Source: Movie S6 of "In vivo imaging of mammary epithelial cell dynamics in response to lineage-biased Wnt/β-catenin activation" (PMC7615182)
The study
The authors switch on a stabilised form of β-catenin in either luminal or basal mammary epithelial cells of living mice, and follow the cells by microscopy through an imaging window implanted over the fourth mammary gland.

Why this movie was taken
It is a long-term view of the basal-targeted model. It shows one mammary end bud in a pubertal SMACre/β-cat mouse. Tamoxifen activates Cre in SMA-expressing basal cells, which switches them from membrane tdTomato to membrane GFP and deletes exon 3 of one β-catenin allele. Green: recombined cells and their progeny (GFP is a proxy for the mutation). Red: non-recombined epithelial cells. Cyan: collagen (second harmonic signal). GFP+ cells lying inside the body of the end bud are called cap-in-body cells. Single panel, 10 frames over 9 days; the printed clock runs from 0 to 216 h, so about one frame per day on average. The delay between tamoxifen and time 0 is not stated for this movie, and no scale bar is visible.

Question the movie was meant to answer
What happens over several days to the GFP+ cells, especially the cap-in-body cells, and to the end bud containing them?

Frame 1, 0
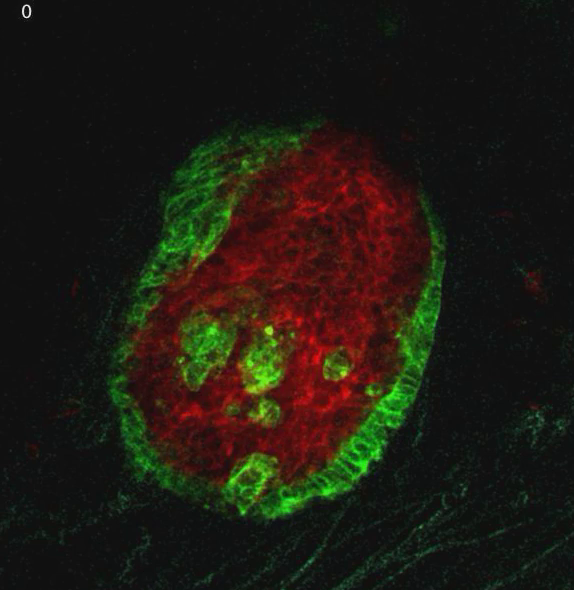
A terminal end bud is the growing tip of a pubertal mammary duct. Normally, an outer layer of cap cells proliferates and supplies the basal, myoepithelial layer of the trailing duct, while the multilayered body cells beneath supply luminal cells. In other studies, cap cells also enter the body of normal buds, stop dividing there and die at a high rate; most apoptotic cells in the body were of cap origin, so how far apoptosis opens the lumen is unsettled (PMC4845990, PMC5488158). Here Cre removes β-catenin's exon 3, which carries the phosphorylation sites that mark it for degradation, so the protein should persist and drive Wnt target genes. The movie asks whether cap-in-body cells then die, persist or expand, and whether the bud keeps its form.

Recombination is already extensive: GFP+ cells form most of the rim, packed as a columnar cap layer along one side of the probable leading end and elongated along the opposite flank nearer the probable neck. The tdTomato+ body remains solid in this plane, with no clear lumen. Within it sit two large multicellular GFP+ clusters and several smaller groups; another bulges inward from the cap layer, consistent with entry from the cap, though one frame cannot show movement. Small bright GFP+ bodies beside the clusters are possibly apoptotic fragments. Collagen fibres run through the stroma beyond the bud.

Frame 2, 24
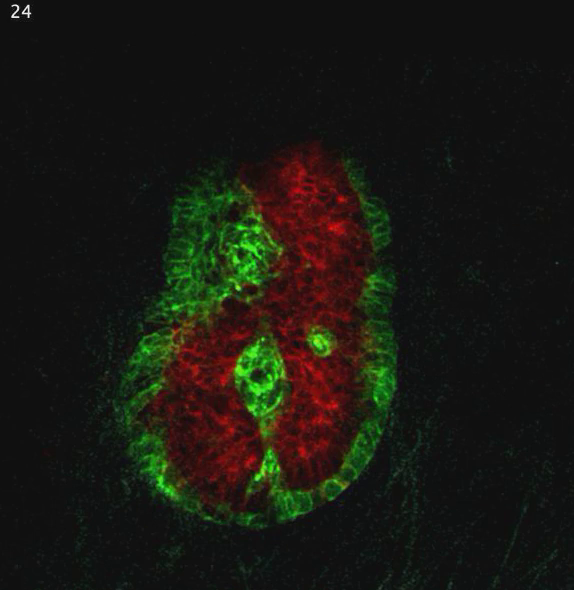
The GFP+ cells inside the body have persisted for a day and now form fewer, more cohesive groups. One spindle-shaped cluster lies on the bud's midline, joined by a thin GFP+ strand to a wedge in the tip's cap layer. This continuity supports the earlier idea of entry from the cap, or an infolding of it, and suggests that some apparent islands connect to the rim outside a single plane. The tdTomato+ body cells flank this seam as two lobes, which could be an early cleft, though no split has occurred.

Nearer the neck, a whorled GFP+ mass now pushes into the body from the thickened flank, and the bud has a waist there. Stabilised β-catenin may be promoting survival, proliferation or adhesion among these cells. One large cluster from the first frame is no longer distinct; it may have merged, died or left the plane, as the section has probably shifted. The small dark space in the central cluster could be a microlumen or a site of cell loss.

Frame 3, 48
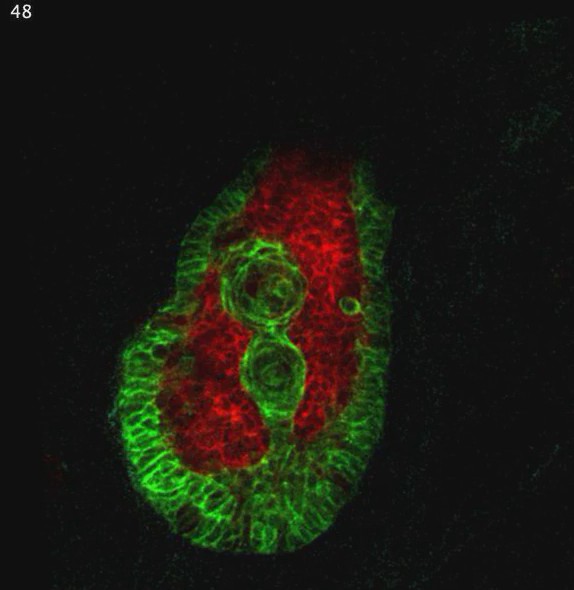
The GFP+ cap-in-body cells have not been cleared; they have organised into two rounded nests, linked in a chain and joined by a stalk to the cap layer. The larger nest, nearer the neck, lies close to where the whorled mass pushed in from the flank at 24 h and is probably that mass, now largely separated from a thinner flank through detachment or a shifted plane. The smaller one lies where the midline cluster was. Their membranes form concentric rings, with GFP at the centre about half as strong as at the rim, suggesting that the outer cells are flattening around an inner core; the larger core also holds rounded dark spaces. In other studies, stabilised β-catenin drives squamous change in mammary epithelium (PMC4490903), so these whorls may be an early version. Without keratin staining, cells wrapped around a microlumen or dying cells remain possible. The small separate group now also appears as a hollow ring.

At the tip, the GFP+ cap layer is much deeper, with tall, crowded cells several deep in places. Proliferation with retention probably contributes, though an oblique plane would exaggerate the depth. The tdTomato+ body is now divided into two lobes near the tip, yet the outer contour remains single, so this is internal partitioning rather than bifurcation.

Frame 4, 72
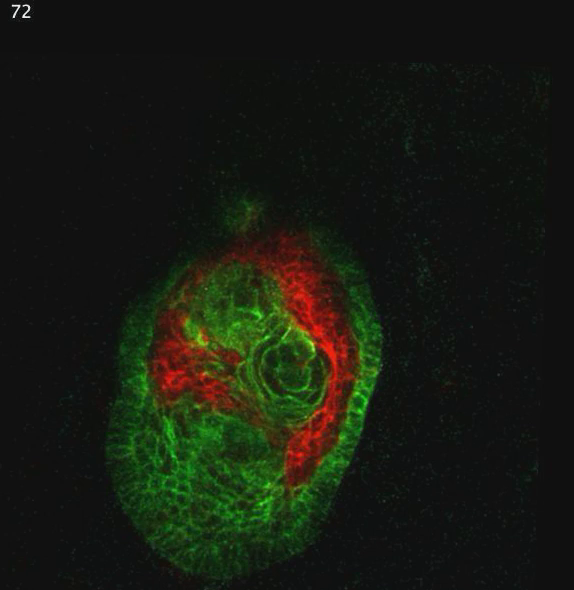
The GFP+ cells now occupy most of the section through the bud, and the tdTomato+ body is reduced to a crescent along one flank and a remnant on the other. Continued proliferation and retention of the mutant cells could produce this, but the section itself is no larger than at 48 h and so much replacement in a day is probably partly a shift in plane. The polygonal GFP+ outlines filling the tip are what cap cells would look like cut obliquely, though a dimmer patch within them could be the centre of another nest. The neck is no longer in view.

One GFP+ nest is now a whorl of thin lamellae separated by dark gaps around a loosened core. It is about as wide as the larger nest at 48 h, so it has grown only if it is the smaller one, which its position nearer the tip suggests. Such layering strengthens the squamous-like reading, with flattened cells perhaps detaching inward, although a lumen filling with dying cells remains possible. Beside it, toward the neck, lies a broader, less ordered GFP+ mass, possibly the other nest. The tdTomato+ cells bordering the whorl are drawn into a thin, curved band, suggesting that a nest compresses them. The smooth outer contour remains single, so the bud still has not bifurcated.

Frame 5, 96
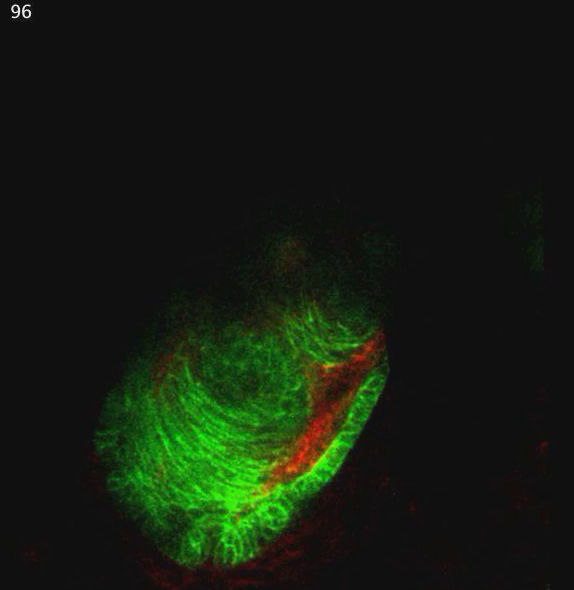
The GFP+ cells now form a whorl far larger than the 72 h one, whose flattened cells lie in many thin, nested arcs around a dimmer core and fill most of the distal bud. Smaller arcs toward the neck may be the edge of the earlier whorl, which would make this a second one grown from the tip mass; it could instead be the earlier whorl enlarged or cut at another level. The bud section is hardly wider than the day before, so the whorl seems to replace the body rather than add to it, and a shift of plane probably contributes. Repeated, ordered flattening favours squamous-like differentiation over a simple lumen of dying cells, although keratin was not imaged.

The tdTomato+ cells survive in this plane mainly as a wedge between the whorl and the cap layer, with a fainter patch on the opposite flank, probably squeezed aside, though the neck is dim. Along the wedge, GFP+ cap cells remain a neat single row, so the outer layer keeps its organisation while inner cells change. At the tip, the cap has become scalloped, with columnar cells fanned into small lobes separated by a notch: perhaps buckling from crowding, or early ectopic budding.

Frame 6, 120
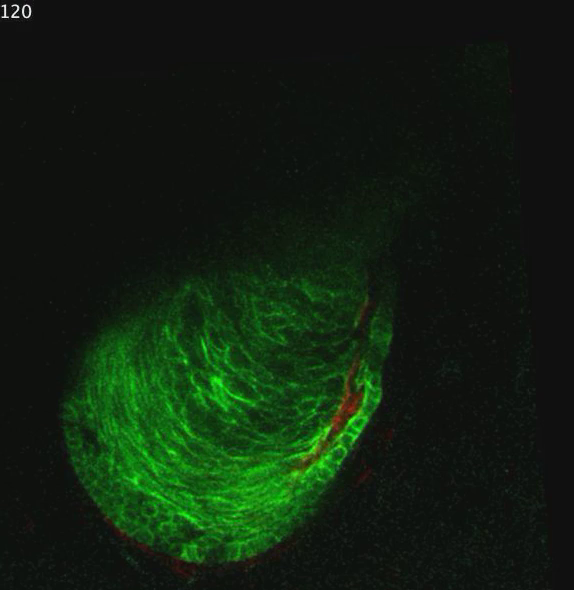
The GFP+ cells now form what looks like one whorl filling almost the whole distal bud, with no boundary left between the two seen at 96 h; they may have merged, or one may lie outside this plane. Their organisation is graded: small polygonal cells lie several deep beneath the tip's rim, then tightly packed flattened lamellae, then a loose centre of thin, separated membranes, dark gaps and a few bright, crumpled strands. That order resembles a stratified epithelium turned inward, with basal-like cells probably feeding flattening layers that loosen or die at the core. It strengthens the squamous-like reading, though neither keratin nor cell death is marked.

The tdTomato+ cells persist here only as a thin strip against the flank, consistent with compression or loss as the bud widens, while the GFP+ cap cells outside them remain a single row. The tip is smooth again, so the lobes at 96 h were probably transient buckling or a plane effect rather than ectopic budding.

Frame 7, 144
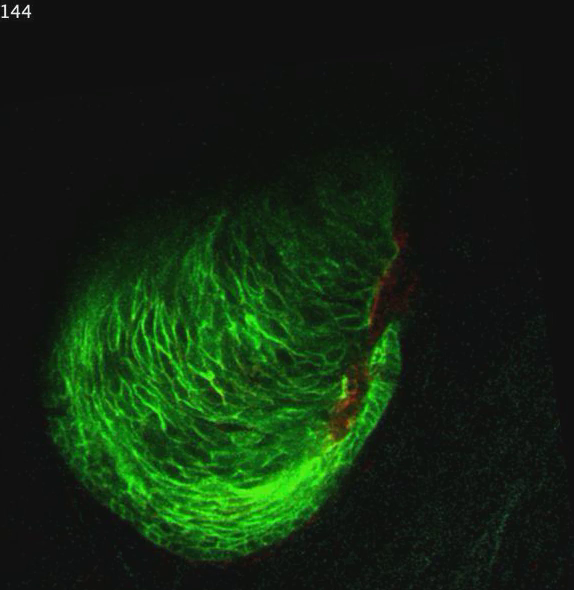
The bud is enlarging around its GFP+ whorl: its section is about a quarter larger than at 120 h, partly because more of the neck end is in view. The whorl's loose interior now extends much farther toward the flank opposite the tdTomato+ strip. There, the fine, tightly packed lamellae of 120 h are replaced by distinct, spindle-shaped outlines with dark interiors, while compact layers remain mainly beneath the tip. Many outlines close around the dark areas, so some apparent gaps are probably cell interiors rather than spaces between detached cells. Flattened cells enlarging as they move inward would fit squamous-like differentiation, although brighter membranes and a shifted plane could also make the outlines look larger.

At the tip, the small polygonal cells form a thinner rim, perhaps because more of them have joined the flattening layers. The tdTomato+ cells have not dwindled further: they cover at least as much of the section as at 120 h, but as two irregular patches rather than one strip. They therefore still survive beside the whorl, with no further loss visible in this plane. The GFP+ cap row beside them tapers to an end, leaving tdTomato signal at the bud's edge nearer the neck: a discontinuous basal layer, or cap cells outside this plane.

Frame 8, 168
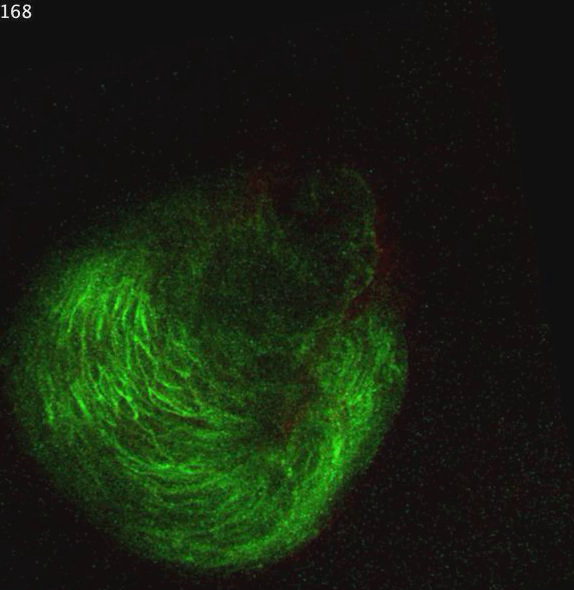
The GFP+ whorl persists and the bud holding it is about a tenth broader and now reaches the edge of the imaged field, so the mutant cells are still being retained after a week, probably with continued growth. Flattened cells still sweep in nested arcs around the tip and far flank, but the core has become a wide, GFP-poor region with few resolvable membranes, and a dimmer patch lies between it and the flank with the tdTomato+ remnant. Advanced squamous-like maturation could do this, as inner cells lose intact membranes or die; in mammary glands with the same exon 3 deletion driven by another Cre, large lesions are replaced by keratinised ghost cells (PMC4490903). Noise is higher and the brightest membranes are weaker, but the far-flank layers stay as bright as at 144 h while core GFP falls by about half, so uniform dimming does not explain it; deeper or differently cut tissue still could. The small polygonal rim cells can no longer be resolved.

Along the flank by the tdTomato+ remnant, a thick band of layered GFP+ cells replaces the neat cap row, suggesting stratification has spread there, unless the cut is oblique. Only faint tdTomato+ traces remain. Nearer the neck, a thin GFP+ border now outlines a rounded, dim compartment, set off by a notch: perhaps another nest, a lumen, or a fold of the bud.

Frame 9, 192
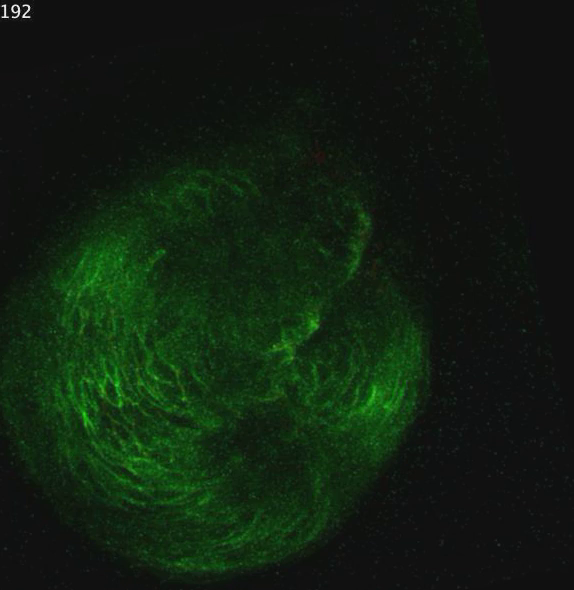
The GFP+ whorl is still neither cleared nor resolved into a duct after eight days: its flattened cells now almost encircle a broad, GFP-poor core, with arcs reappearing at its neck end. The core runs without a break into the dim compartment seen at 168 h, so that compartment is probably part of this whorl rather than another nest. Its border has become a thicker, irregular GFP+ band, with a dark cleft between it and the layered flank. This could be a fold between two expanding masses, or the space the tdTomato+ cells occupied.

The patch between the core and the tip's lamellae, already dim at 168 h, has deepened into a second GFP-poor area at least as dark as the core, and the flank's compact band has loosened into separate arcs. Cells in these places may be maturing or dying as in the core, but dimmer signal and a shifted plane could contribute. The flank bulges slightly farther, consistent with continued growth. The tdTomato signal is barely detectable; it is weak across the whole frame, so this does not show that the non-recombined cells are gone.

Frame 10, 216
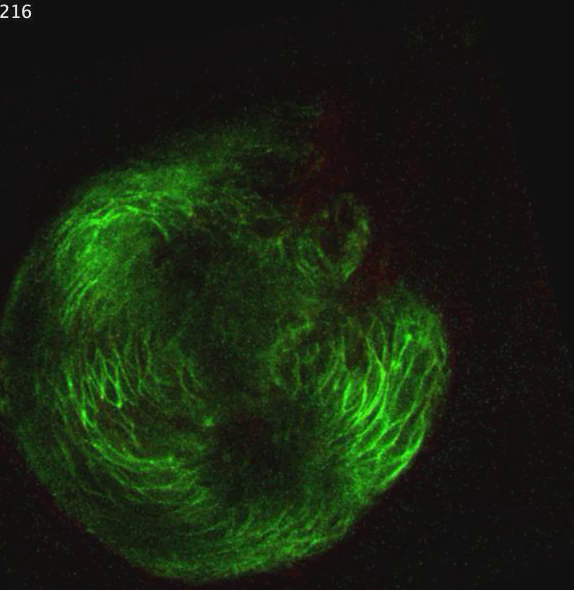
The GFP+ flank cells look intact rather than dying: sharp membranes enclose long, spindle-shaped outlines stacked from the edge inward. This fits spreading squamous-like maturation, but the layers are no more widely spaced than before, so clearer imaging and a shifted plane may explain much of the change and enlargement is not established. The core and the second area near the tip stay GFP-poor while flank membranes sharpen, which makes dimness alone a weaker explanation; inner cells have probably lost membranes or died, leaving debris, keratin-like material or fluid, all untested here.

The flank bulges farther beside a more open notch, which looks like a fold between expanding masses rather than bifurcation. Near it, GFP+ cells form a small loop, and diffuse tdTomato signal may mark surviving non-recombined cells or background. Layered arcs now also curve tightly round the neck end of the core.

Over nine days, GFP+ cells persisted, with cap-in-body nests apparently contributing to a whorled mass that replaced most of the visible body. The bud's section first shrank, then more than doubled between 96 and 216 h, probably mainly by growth, although part of the early bud lay outside the plane. No new duct or open ductal lumen is evident.

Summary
In a normal end bud, cap cells supply the basal layer and body cells the luminal cells, while cap cells that enter the body mostly die (PMC4845990). Here, recombined GFP+ cells, presumed to carry stabilised β-catenin, formed most of the cap and several clusters in a solid tdTomato+ body at 0 h. By 24 h, one cluster was joined to the tip's cap by a strand. By 48 h, two nests of concentrically arranged cells formed a chain on a stalk from a deepened cap. At 72 h, a lamellar whorl lay beside a broad GFP+ mass; by 96 h, a much larger whorl filled most of the distal section. By 120 h, one apparent whorl graded from small polygonal rim cells through flattened lamellae to a loose centre, leaving tdTomato+ cells as a thin strip that still persisted at 144 h. From 168 to 216 h, the core became GFP-poor and layered cells replaced the flank's cap row. The bud's section shrank between 0 and 96 h, then more than doubled by 216 h. Proliferation, retention and squamous-like differentiation probably drove this, but none was directly marked, and shifting planes and the absence of a scale bar prevent a growth rate.

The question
The movie answers partly. The GFP+ population in the body was not cleared: clusters at 0 h were followed by organised nests at 48 h and a whorled mass from 96 h onward. The bud broadened from 120 h and its visible tdTomato+ body was largely replaced, with no clear duct, bifurcation or open ductal lumen. Daily sampling and changing planes prevent following individual clusters, so some may have died, and the final mass may derive from cap-in-body cells, the cap layer or both. Without a control bud, the movie alone cannot attribute the outcome to β-catenin. Signal levels vary between late frames, so the near-absence of tdTomato at 192 h may exaggerate replacement.

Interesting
1. GFP+ nests connect to the tip's cap by a strand or stalk (24 and 48 h). Cap-in-body cells may enter as a cohesive group rather than singly. In the study's 12.5 h movie of the same model (Movie S5), a small GFP+ group beside the cap separates and rounds into a ball of nested cells, supporting cohesive entry and early wrapping at a smaller scale; its ragged, fainter end state leaves death possible for some groups. Full z-stacks every hour, with multicolour clonal labels and a Cre-only control, would test it.

2. Small rim cells, flattened layers and a loose or GFP-poor core (120 to 216 h) suggest an inward-facing stratified epithelium. I am fairly confident of the layering, less so of squamous identity, although exon 3 deletion driven by another Cre does produce keratinised lesions with ghost cells (PMC4490903). Stain the imaged bud for K14, K10, loricrin and cleaved caspase-3, and use EdU to see whether the rim feeds the layers.

3. tdTomato+ cells dwindle to a strip beside the whorl while a neat GFP+ cap row persists outside them (120 h), but do not shrink further by 144 h. This could be compression, displacement or cell competition; confidence in true loss is low. Whole-bud counts with death and proliferation markers, beside Cre-only controls, would distinguish these.

